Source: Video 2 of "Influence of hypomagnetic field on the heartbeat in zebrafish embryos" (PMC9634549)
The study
The authors raise wild-type (AB) zebrafish embryos at 23 °C, from 2 to 116 h post fertilization, in either the normal geomagnetic field (51.7 µT) or a near-zero "hypomagnetic" field made with Helmholtz coils, under a 16 h light/8 h dark cycle or constant light. They follow survival, body form and heartbeat.

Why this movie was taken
It is one of several supplementary videos of individual animals, showing development alongside the heartbeat measurements. It is a single greyscale panel of unstained, unlabelled tissue under a light microscope, with no fluorescent marker. The animal is probably from the hypomagnetic group, but the file has no descriptive caption; its exact treatment, lighting and age are not stated. The heart recordings in the study used a monochrome camera at 100 frames per second, without anaesthetic; whether this file plays at that rate is not stated. No clock or scale bar is visible.

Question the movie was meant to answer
What is the body form of this animal, and what movement, if any, can be seen in its heart, vessels and body?

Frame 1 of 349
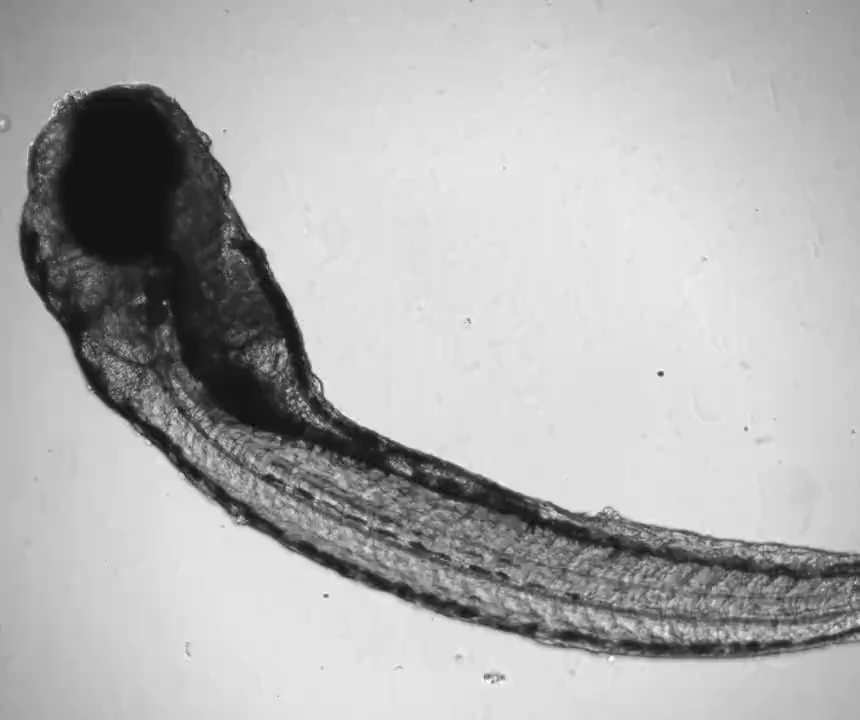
This is a zebrafish embryo or early larva seen from the side, and at this stage its heart should already drive a closed circulation. Normally the pacemaker region at the venous inlet starts each beat, the atrium and then the ventricle contract, and blood runs through the dorsal aorta and returns by the cardinal veins. The movie asks whether that pump, the vessels and the swimming muscle are working in an animal probably raised in a near-zero magnetic field.

The body plan is well advanced. The eye is densely pigmented, chevron-shaped muscle blocks flank the notochord along the trunk, and melanophores form dorsal, lateral and ventral stripes. The trunk is bent toward the belly, so the back is convex; a fixed axial defect or a held posture could both explain this. The yolk no longer bulges, so much of it has probably been consumed, and I see no clearly inflated swim bladder, although pigment could hide one. The heart should lie ventrally, behind and below the eye, but the tissue there is dark and its chambers cannot be separated; no ballooned pericardium is obvious. Small blebs along the head and belly margins may be loosening skin cells. A single frame cannot show whether the heart beats or blood flows.

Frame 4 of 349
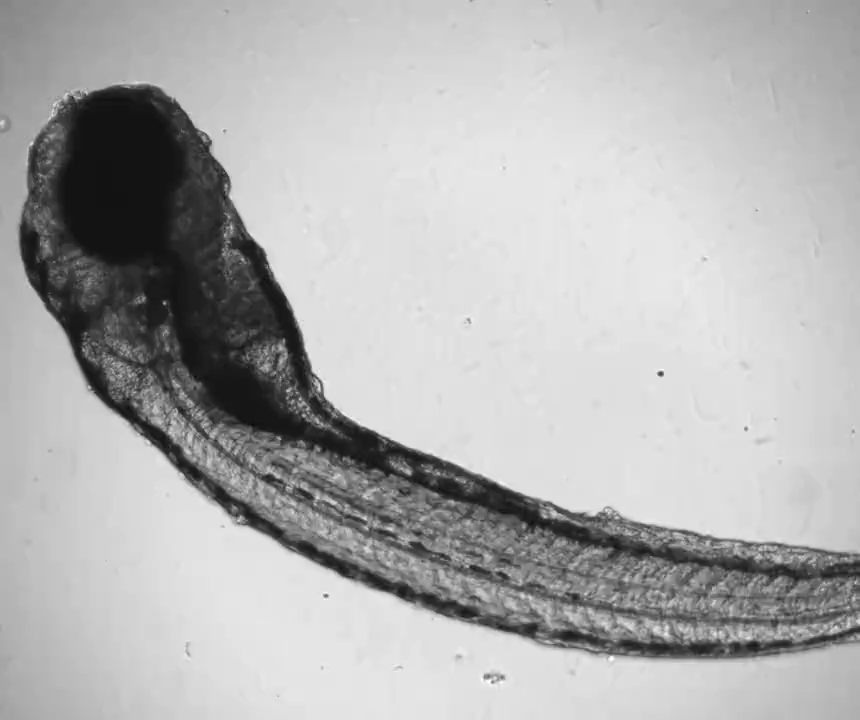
The animal stays at rest, and I see no movement of its heart, blood or body over these four frames. The trunk keeps the same ventral bend, and the muscle blocks, melanophore stripes and skin blebs hold their positions, so the swimming muscle is not producing a visible twitch.

This says little about the heart. If the file plays at the recording rate of 100 frames per second, the interval is only about 30 ms, whereas a zebrafish heart of this stage typically needs several hundred milliseconds per beat. Even at ordinary video speed it would cover only part of a beat, so a pause between contractions and a stopped heart would look alike. I also cannot make out blood cells moving along the vessels beneath the notochord, but fine flow could be lost under the pigment or to video compression. The unchanged bend fits either a fixed curvature or a held posture.

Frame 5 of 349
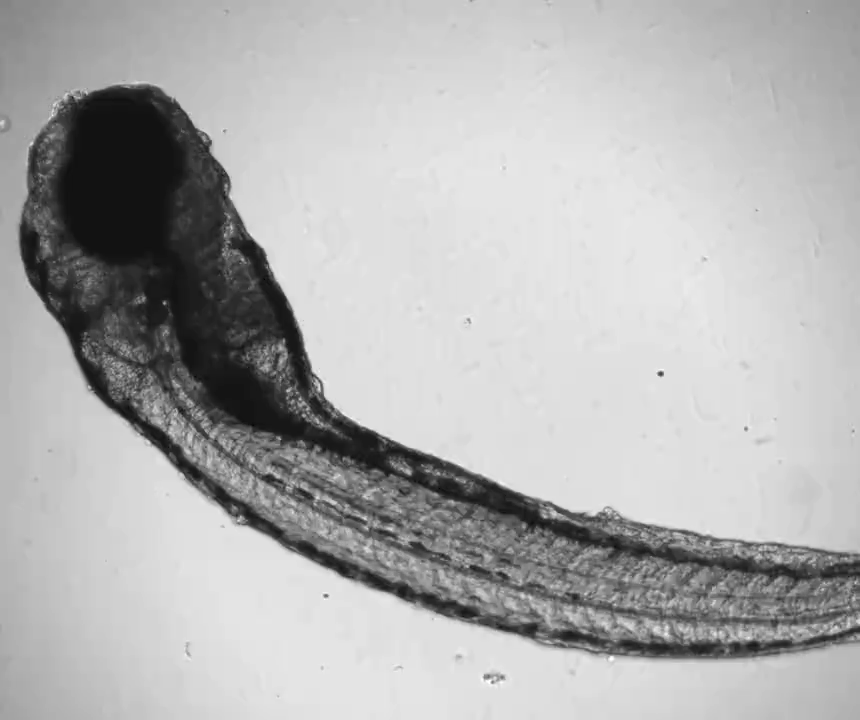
The animal did not visibly change over this single frame step. The muscle blocks, notochord, ventral melanophore stripe and the small skin bleb on the belly margin all keep their places, so the trunk muscle produced no detectable twitch and the ventral bend was held. Along the trunk, including the tissue beneath the notochord where the main axial vessels should run, I can follow no blood cell from one frame to the next; the faint differences in texture there have no consistent direction and are no larger than compression flicker.

One frame step is too short to judge the heart, because even a normally beating ventricle would move little in that time, and its walls remain hidden in the dark tissue behind the eye. Stillness here therefore fits a resting, living larva as well as one whose circulation has failed. Repeated wall motion or directed blood-cell movement over many more frames would separate the two.

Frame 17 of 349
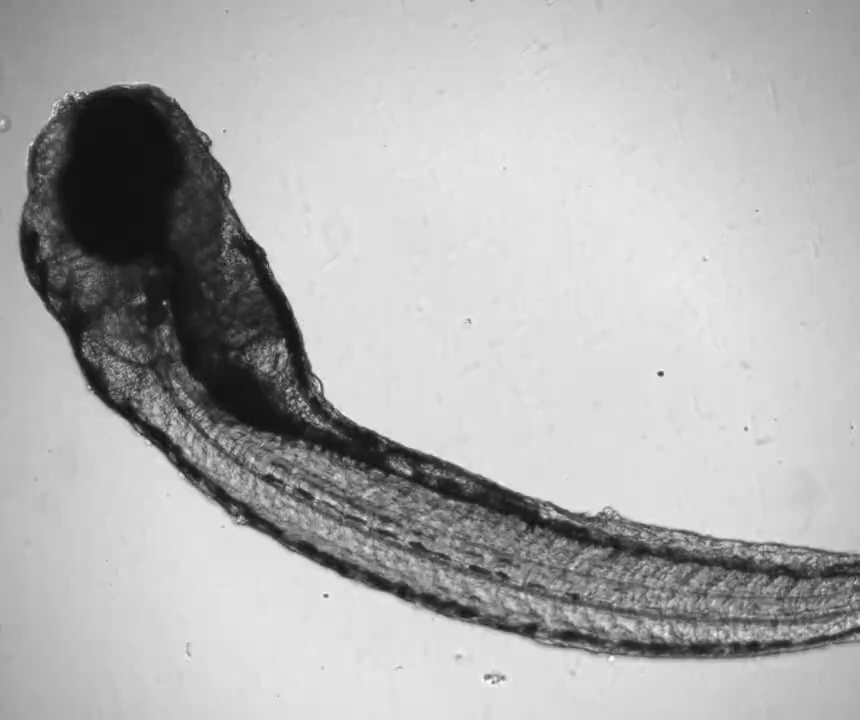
The larva's circulation begins to show itself over these twelve frames, although its trunk muscle does not twitch. Just beneath the notochord, where the dorsal aorta should run, a dark cluster of blood cells slides toward the tail, the direction expected of arterial flow. At the throat, below the eye and just ahead of the ventral pigment stripe, the body margin draws slowly inward, as it might while a heart beneath it is changing volume between beats.

Only the coarsest cells can be followed, because compression holds most fine texture still in these early frames, so the apparent stillness of other vessels means little. I cannot yet follow the vein. The interval is about 0.12 s at 100 frames per second, or nearly half a second at ordinary video speed, and no complete beat is seen. The muscle blocks, the rear of the abdomen and the skin bleb beside it keep their places, so the moving cells are not carried by a shift of the body.

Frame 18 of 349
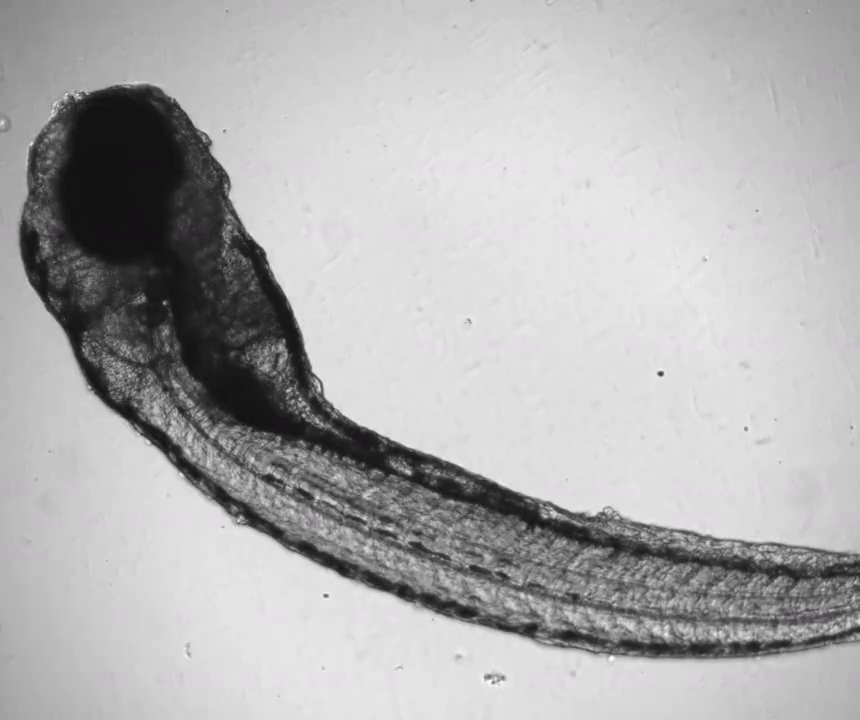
The larva's blood moves over this single frame step while its trunk stays still. Cells in the dorsal aorta, just beneath the notochord, step toward the tail, and cells in the more ventral vessel, probably the posterior cardinal vein, take a smaller step toward the head. Opposite movement in two parallel vessels cannot come from a shift of the animal, so it fits an arterial and a venous limb of one circulation.

The whole picture is refreshed at this frame, and the step may gather movement that compression held back over several earlier frames, so it should not be read as a speed. The muscle blocks, the ventral melanophore stripe and the blebs on the ventral margin keep their spacing, so no swimming contraction occurred. One step is far too short to show a heartbeat.

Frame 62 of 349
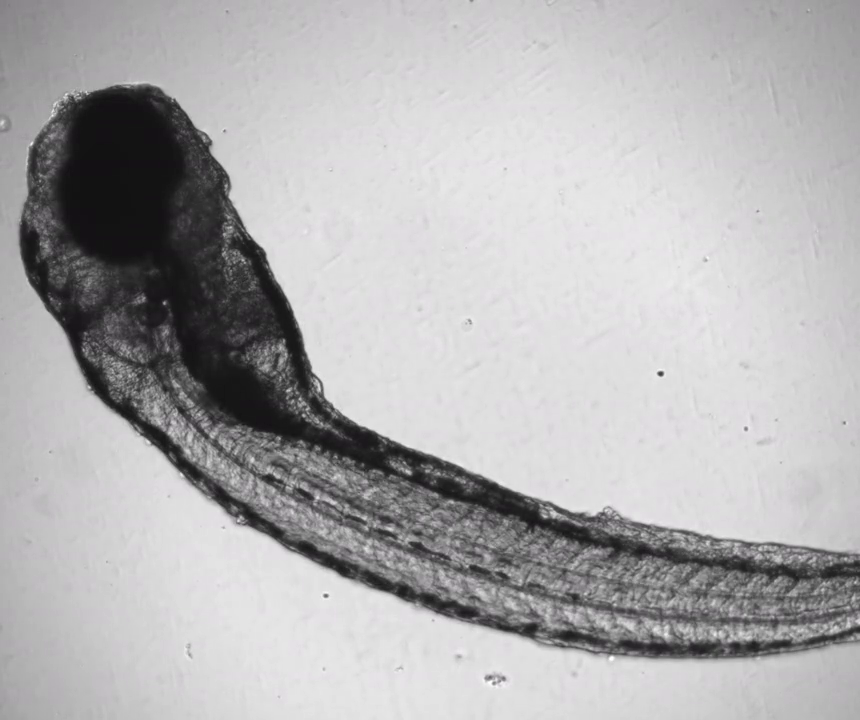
The larva's heart beats twice in these 44 frames and drives a working circulation. The throat margin below the eye pushes outward quickly near frames 22 and 50 and draws back slowly in between, while the pale granular tissue just inside it, the heart region, dulls and brightens with it. Each push is followed within about six to eight frames by a surge of blood cells toward the tail in the dorsal aorta, near frames 30 and 56, so the pulse leaves the heart and reaches the trunk as it should.

The ventral vessel carries cells steadily toward the head, as the posterior cardinal vein does when it returns blood. Behind the vent, aortic flow is slower, probably because blood has been shared out to side vessels on the way.

One beat takes about 28 frames here, which is 0.28 s at 100 frames per second or nearly a second at ordinary video speed. The trunk muscle does not twitch and the ventral bend is held, so this is a resting, living animal.

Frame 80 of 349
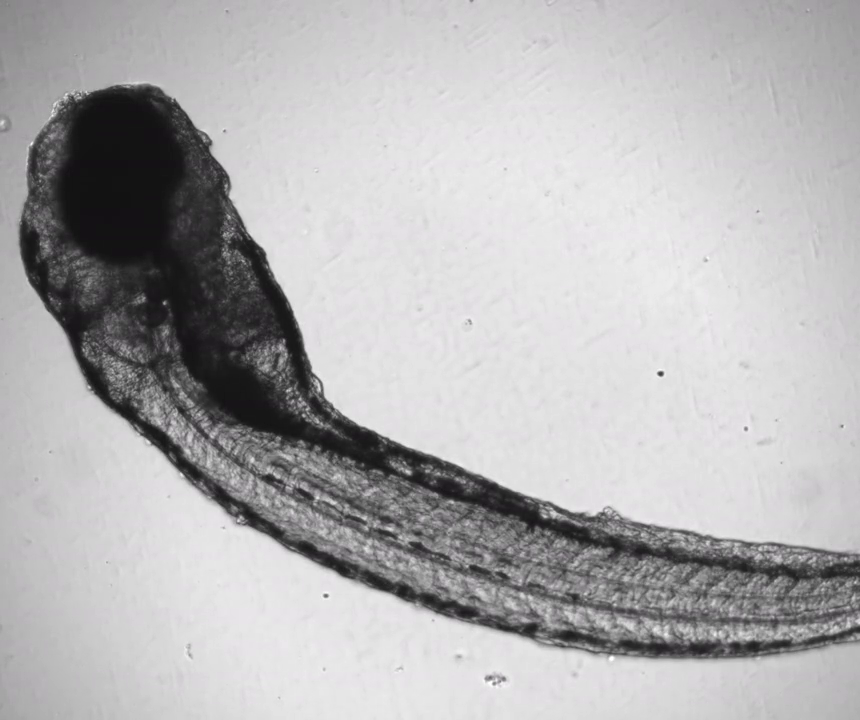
The larva's heart completes one relaxation and starts another beat. Through about frame 74 the blood cells in the dorsal aorta slow down, though they keep moving toward the tail, and the throat margin draws gradually inward. Near frame 78 the margin pushes out again and the aortic cells speed up at once, about fourfold by frame 80. The slow decline and sharp rise are the shape expected of an artery fed by an intermittent pump, in which stretched outflow walls may keep blood moving between beats.

The posterior cardinal vein keeps a nearly even stream toward the head through the same interval, so the pulse has been smoothed out by the time blood returns. The rear abdomen, the skin blebs and the bent trunk hold their places, and no muscle twitch is seen. The beat comes about 28 frames after the last, so the rhythm looks steady so far.

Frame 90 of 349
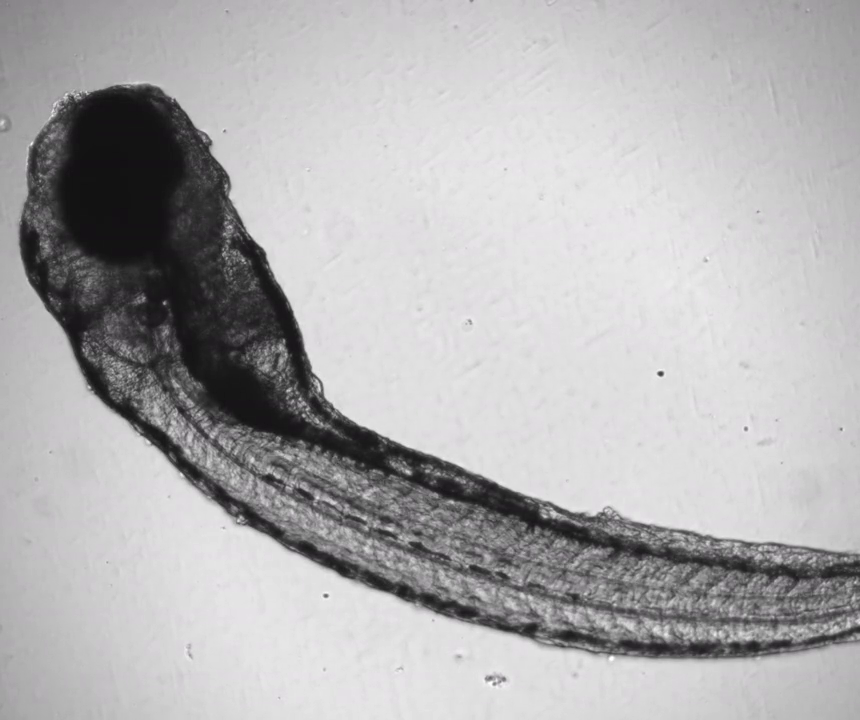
The larva is in the fast phase of the beat that began near frame 78. Blood cells in the dorsal aorta run toward the tail at their highest speed near frame 86, while the throat margin over the heart starts to draw back inward. The rear part of the pale heart region, which was dull before the beat, brightens over these frames. A chamber that has just emptied its blood would let more light through, so this is probably a chamber that has ejected, though no wall can be outlined.

The cardinal vein continues toward the head without a matching surge. The belly wall behind the heart, the rear abdomen and the skin bleb stay in place, and no gut wave or twitch is seen. The aortic peak trails the outward push by several frames, as expected if the heart drives the flow.

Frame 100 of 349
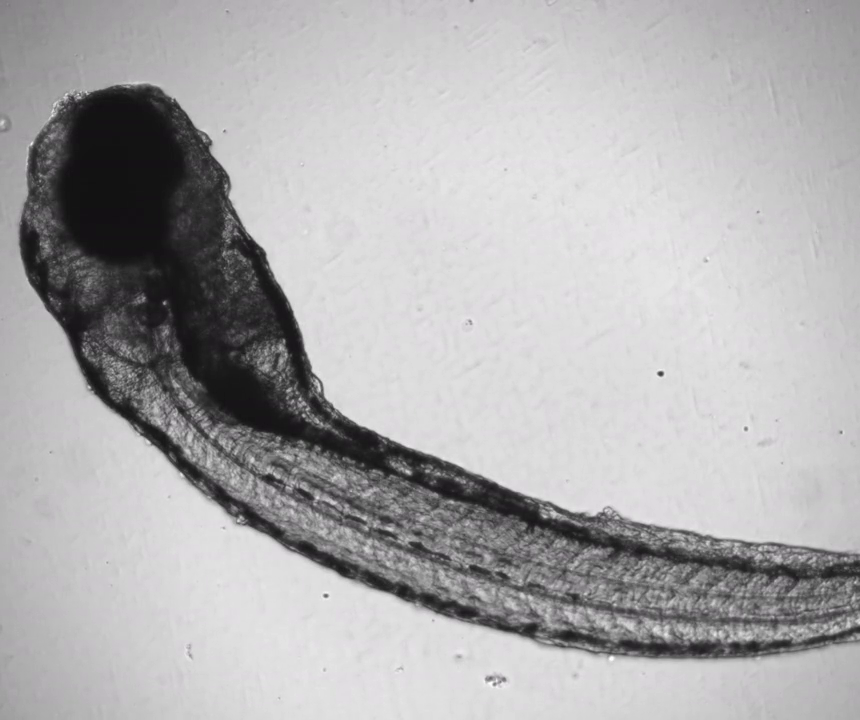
The larva's heart refills here, and flow in the dorsal aorta fades without stopping. Over these ten frames the aortic cells near the abdomen slow to less than half their earlier speed, still heading for the tail, while the throat margin draws slowly inward. The rear part of the pale heart region darkens again, which would fit a chamber filling with light-absorbing blood. Behind the vent the aortic cells come almost to rest between beats.

The cardinal vein keeps delivering cells toward the head at an even pace, so filling continues while ejection pauses. The changes in the heart region return at the same point of each cycle and are absent from tissue just beside it, so they come from the heart rather than from video compression. The trunk muscle holds the same bend.

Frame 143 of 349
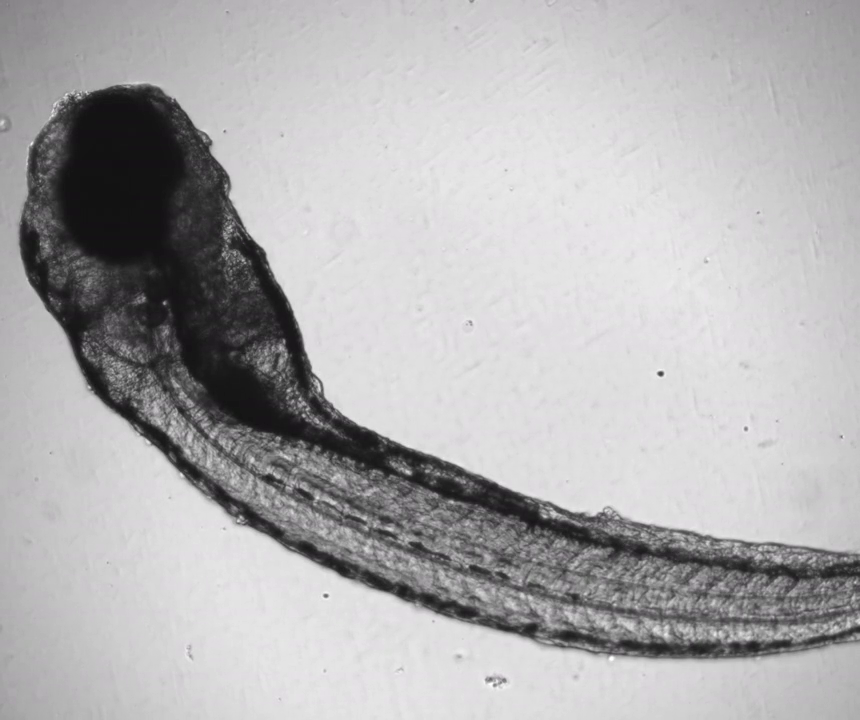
The larva's heart beats twice more, near frames 104 and 129, and its circulation keeps pace. Each time the throat margin pushes out, blood cells in the dorsal aorta surge toward the tail a few frames later, near frames 110 and 136, then slow to about a third of peak speed before the next beat. The cardinal vein runs steadily toward the head throughout.

The pale heart region shows an order as well: its rear part is darkest just before the push and its front part just after it. Blood passing forward from one chamber to the next would produce that sequence, either atrium to ventricle or ventricle to bulbus arteriosus, but I cannot outline walls well enough to name the chambers.

Single cells also pass along thin intersegmental vessels between the muscle blocks, so blood reaches the trunk muscle and not only the main vessels. The muscle does not contract and the bend is unchanged.

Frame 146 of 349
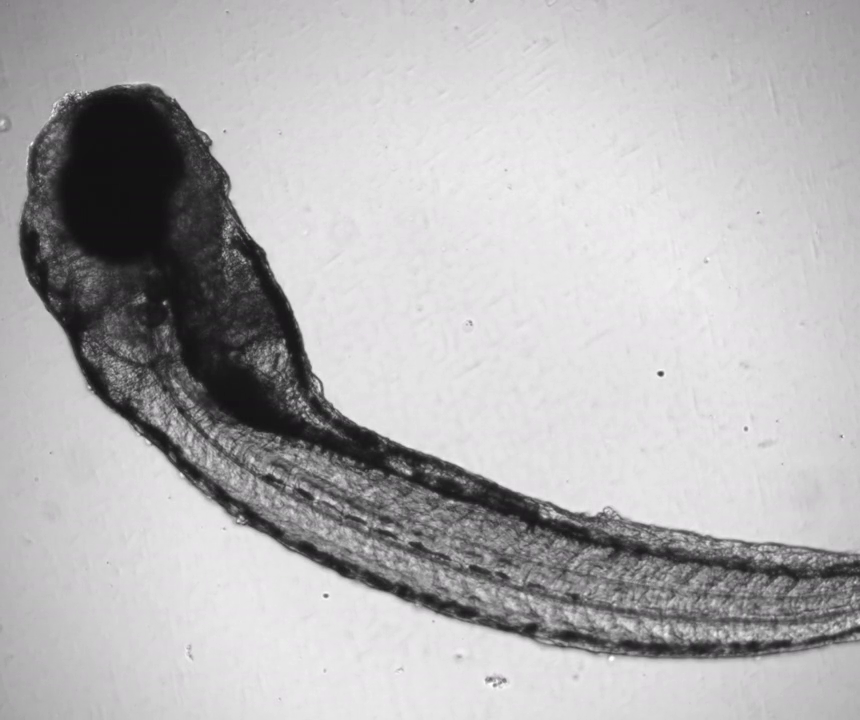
The larva is between beats over these three frames, and its blood is still flowing. Cells in the dorsal aorta near the abdomen move toward the tail at a moderate, falling speed, and cells in the cardinal vein move more slowly toward the head. The rest of the body does not move: the rear abdomen, the skin bleb and the muscle blocks hold their places.

The interval is about a ninth of one heartbeat, so little change in the heart itself is expected, and the throat margin barely shifts. Flow that continues while the heart is not pushing suggests that the elastic outflow tract and aorta release stored blood between beats, as in other fish, but this movie cannot show the vessel walls stretching. The tissue brightens slightly everywhere near here, which is a change in illumination rather than blood volume.

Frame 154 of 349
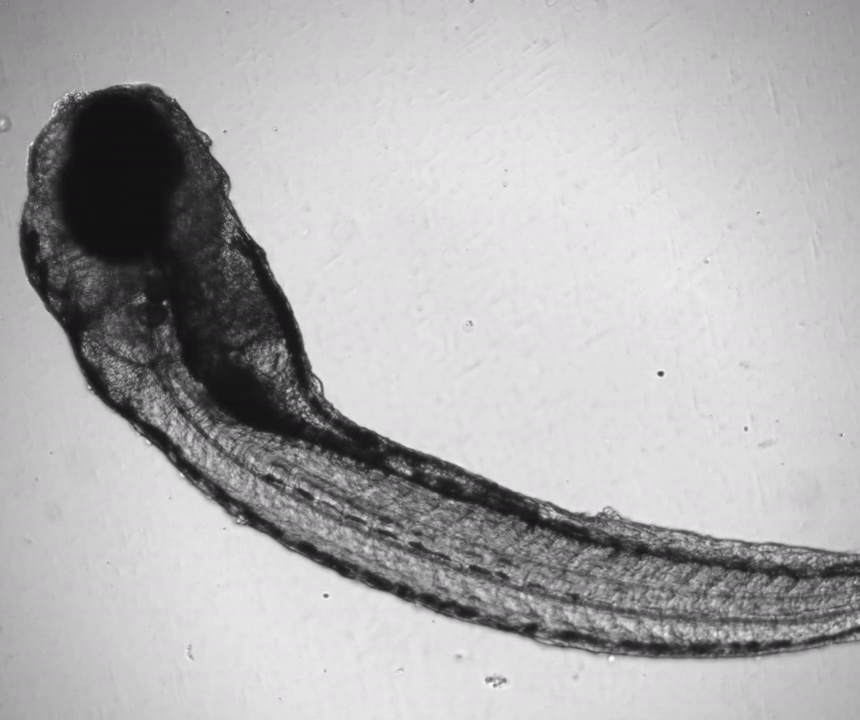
The larva's heart reaches the end of its filling phase. Blood cells in the dorsal aorta slow to their lowest speed near frame 152, without reversing, and the rear part of the pale heart region is dullest near frame 153. A chamber that has filled with blood would absorb more light, so the dulling and the slow aortic flow probably mark the same moment, just before the next ejection.

The cardinal vein goes on carrying cells toward the head at about the same speed as before. The eight frames cover nearly a third of a beat. The rear abdomen, the skin bleb and the trunk muscle keep their positions, so only the heart and the blood are moving. Flow that never turns backward suggests that backflow through the heart is small, although the valves themselves are not visible.

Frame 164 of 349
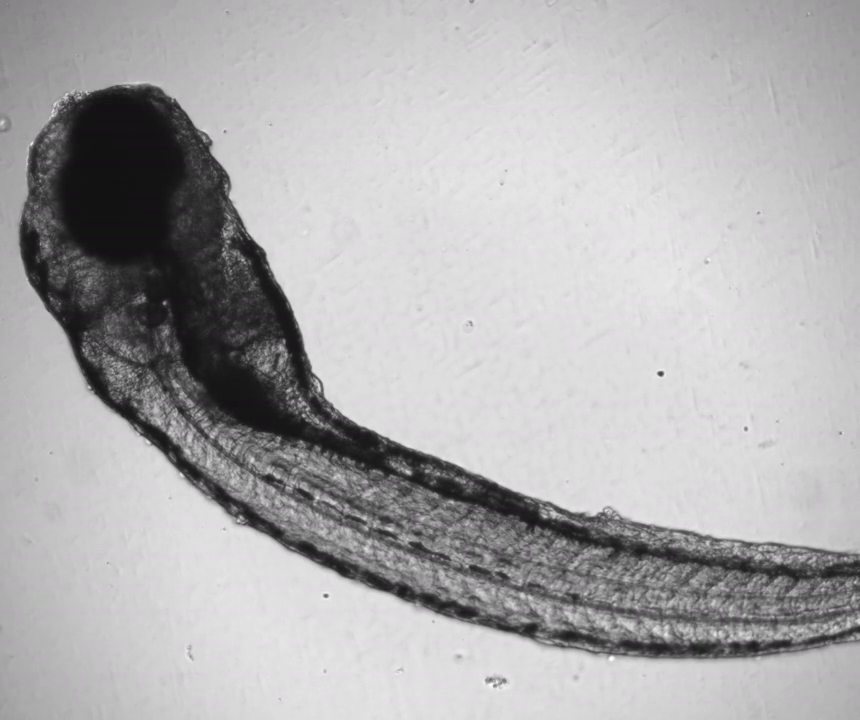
The larva's heart beats near frame 155, and the effect on the circulation is plain. The throat margin pushes outward over about five frames, the rear part of the pale heart region brightens as it probably empties, and blood cells in the dorsal aorta speed up more than twofold, reaching peak speed near frame 163. Ejection in the heart and acceleration in the aorta are therefore linked in time.

The cardinal vein does not share the surge; its cells keep an even pace toward the head. Between the heart and the vein the blood passes through narrow vessels, whose resistance normally damps the pulse. The eye edge, the rear abdomen and the skin bleb stay in place and the trunk does not twitch, so the heart moves only the soft tissue around it.

